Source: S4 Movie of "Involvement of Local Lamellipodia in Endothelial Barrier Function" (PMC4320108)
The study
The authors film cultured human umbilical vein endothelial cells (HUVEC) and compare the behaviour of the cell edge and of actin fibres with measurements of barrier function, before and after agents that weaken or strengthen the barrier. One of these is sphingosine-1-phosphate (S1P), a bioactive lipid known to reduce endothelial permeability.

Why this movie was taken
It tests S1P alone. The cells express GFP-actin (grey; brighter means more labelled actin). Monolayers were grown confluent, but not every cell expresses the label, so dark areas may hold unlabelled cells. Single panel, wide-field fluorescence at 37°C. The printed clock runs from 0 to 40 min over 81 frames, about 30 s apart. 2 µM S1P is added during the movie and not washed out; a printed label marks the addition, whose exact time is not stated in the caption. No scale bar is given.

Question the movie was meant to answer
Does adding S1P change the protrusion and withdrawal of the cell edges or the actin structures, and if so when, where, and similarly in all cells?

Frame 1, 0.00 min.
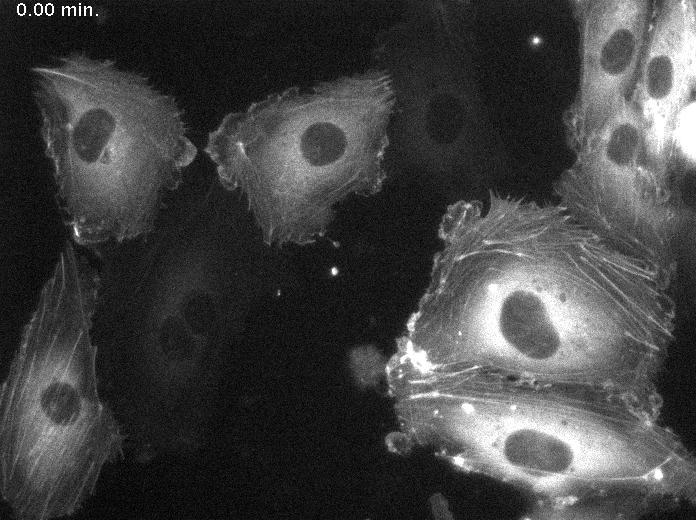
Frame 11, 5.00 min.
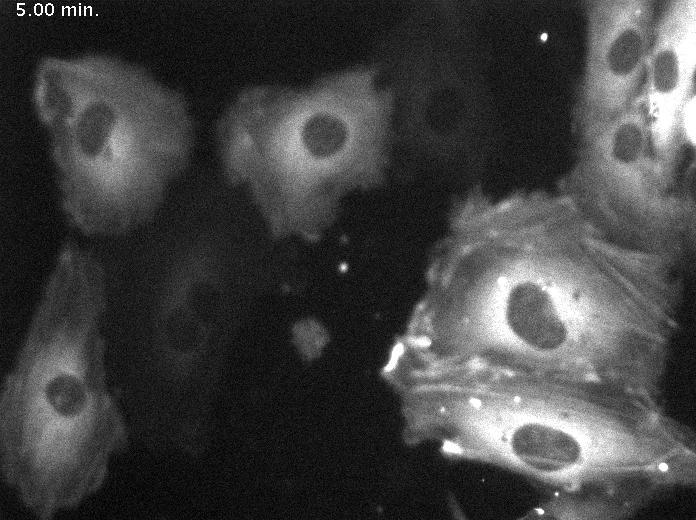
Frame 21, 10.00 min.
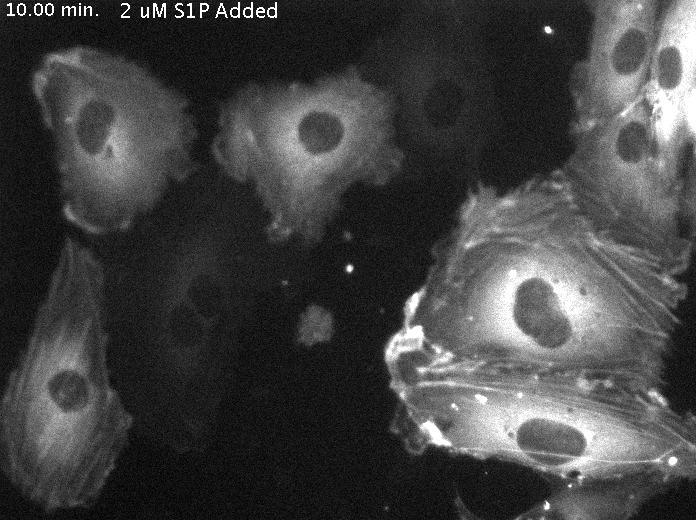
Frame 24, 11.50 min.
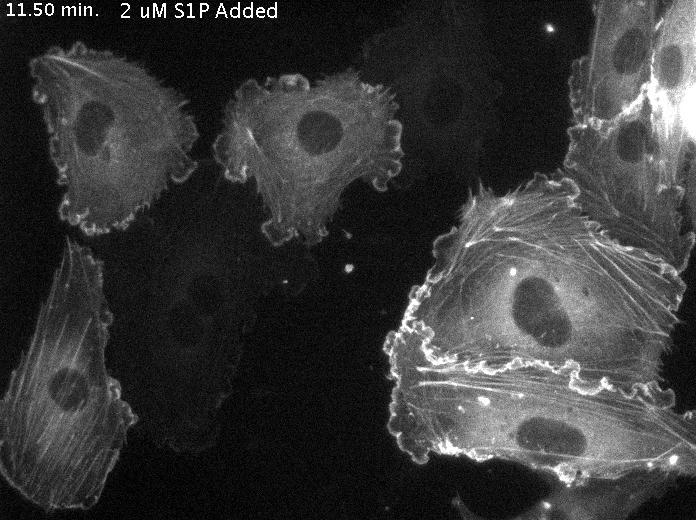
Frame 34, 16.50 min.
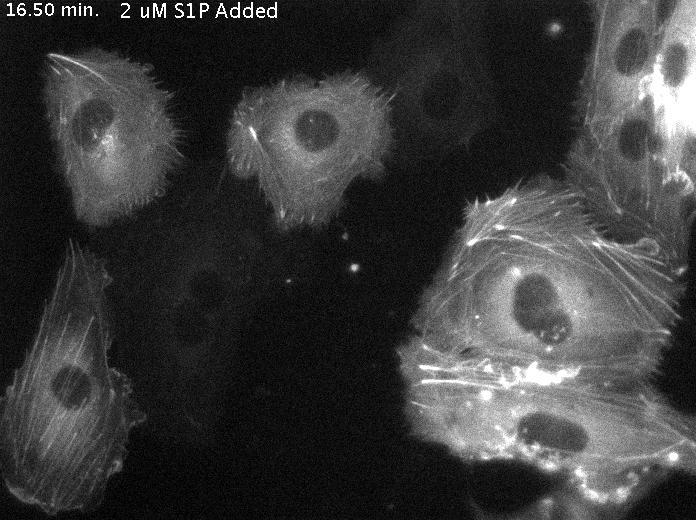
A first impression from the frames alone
One nucleus is progressively pinched into a large and a small lobe, and actin structures gather over the small lobe. Seen: the nucleus is slightly indented at 0 min and more indented at 8-10 min, before S1P can have acted. It is clearly two-lobed at 11 min, deeply constricted by about 20 min, and looks like a large body and a small round lobe joined by a narrow neck from about 27 min to the end. From 11.5 to about 18 min the actin curl and specks lie mainly over the small lobe, not the large one. The smaller lobe often looks darker late in the movie. Inference: sustained local squeezing by perinuclear actomyosin could make a nuclear bleb or herniation. The early start suggests S1P accelerated the process, if it affected it at all. Two overlapping nuclei sliding apart, or a vacuole pressing on the nucleus, would look similar.

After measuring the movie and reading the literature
One notched nucleus deepens as its cell shrinks
In one of seven cell nuclei followed, an already notched nucleus seems to split into a large and a small lobe, mainly from about 12 minutes after a lipid signal was added and while the cell was shrinking, but other shrinking cells did not do this and the cause is untested.

The tests that would settle this, a DNA or lamin stain, depth sections, a vehicle control and a contractility inhibitor, cannot be run on this movie. What can be said is about one nucleus: 1 of 7 followed here became two-lobed, and 0 of 7 enlarged in S5 did so after S1P.

That nucleus does change. It begins as a bean with a concavity on its right side and ends looking like a large and a small body. Its projected area falls about 40%, its solidity falls from about 0.96 to 0.6-0.7, and the lobe centres separate from about 9 to 13 um.

The details need correcting. The notch, with a paler band across it, precedes S1P, and the apparent deepening at 8-10 min coincides with a loss of focus. Neck brightness rises mainly after 20 min, with a best breakpoint at 22.5 min. A noisier outline measure drifts down earlier, even before S1P, so an early slow start is not excluded.

The actin curl is real but poorly matched to the pinch. It peaks at 12.5-14.5 min and is gone by about 21 min, before most of the change, and it lies within the lobe rather than around the neck. Specks also appear over the round top-centre nucleus, which is not pinched.

Retraction fits the timing better. The upper cell loses about a quarter of its footprint, starting before the neck breakpoint. The top-centre nucleus is smaller and longer after its cell retracts, the lower nucleus also shrinks, and the bottom-left nucleus in a non-retracting cell does not change. But retraction is not enough: only 1 of 4 single retracting cells became two-lobed, the retracting top-right group kept undivided nuclei, and a notched nucleus in S5 did not deepen. I infer, from one case, that an earlier notch was also needed, with bright cytoplasm filling and covering it. In wide-field, covering and narrowing cannot be told apart; falling area and no dark overlap argue, not decisively, against two nuclei.

Lobed nuclei occur without S1P in S9 and S10. The paper reports retraction and shows this cell in Fig 2A, but the text searched, Fig 2 and S6 Fig report no nuclear change. Nuclear infolding and area loss in HUVEC as they round up are published (PMC12910434). What is left is one striking cleft in one cell, with its cause and any role of S1P untested.

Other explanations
1. Bright cytoplasm over or under the nucleus hides an intact fold or neck, little true narrowing (about 25%). For: wide-field; the adjoining half of the large lobe also pales from about frame 44. Against: lobe centres move apart 9.2 -> 13.4 um (hand-interpolated). Needs a z-stack.
2. Two overlapping nuclei, or nucleus plus micronucleus, sliding apart (about 15%). For: pale band from frame 1; lobes separate; apparently binucleate cells in S1 and S9. Against: total projected area falls, no dark overlap lens; contraction could hide an area rise. Needs a DNA stain.
3. Local squeezing by the actin seen on the small lobe (about 5%). For: it lies over that lobe; Fig 6 shows more phospho-myosin after S1P. Against: it is not a ring at the neck, fades by about frame 43, and similar specks lie over an unpinched nucleus. General cell contractility is not tested by this.
4. Herniation or rupture (about 3%): untestable here; the lobe shrinks rather than grows.
5. Vacuole (about 2%): the lobe is as dark as the nucleus at start and end, and a vacuole could be as dark.

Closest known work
Nearest, opened (passages): PMC12910434. HUVEC rounded with cytochalasin D in about 20 min wrinkle the nuclear lamina at constant volume and surface area, and rounding cells under shear lose projected nuclear area. Same: cell type, infolding and area loss as cells lose spread area. Differs: actin disruption or shear, not S1P; many wrinkles, not one cleft. Left as new: one cleft deepening into two apparent lobes after S1P, in one nucleus.
Opened (passages): PMC5527285, excess actomyosin contractility deforms and ruptures nuclei; HeLa and cancer cells with myosin-phosphatase loss over days.
Abstract only: PMC4796365 (perinuclear Arp2/3 actin), PMC12868199 (calcium/INF2 perinuclear actin rim), PMC5730574 (lamin A/C and apical actin cables). The title and abstract searches found no report of S1P acutely pinching an endothelial nucleus.

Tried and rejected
A half-level threshold under-segmented frames 1-7. Lobe splitting failed in several frames. The outline neck width is noisy and disagrees with the brightness measure before 20 min. Overlays showed that automatic outlines miss the top-centre nucleus at frames 45-59, the top-left one after frame 61, and include a neighbour for the second top-right nucleus at frames 11-45; those values are withdrawn, including the top-centre 1.67 aspect ratio and 'same step' area claim of my first draft. Speck contrast for bottom-left and lower cells is spoiled by stress fibres or mis-tracking. A slope change at frame 21 was not the best fit; the baseline is mostly out of focus, so it is no clean control. My first draft's three-cell agreement between retraction and nuclear change is narrowed accordingly.

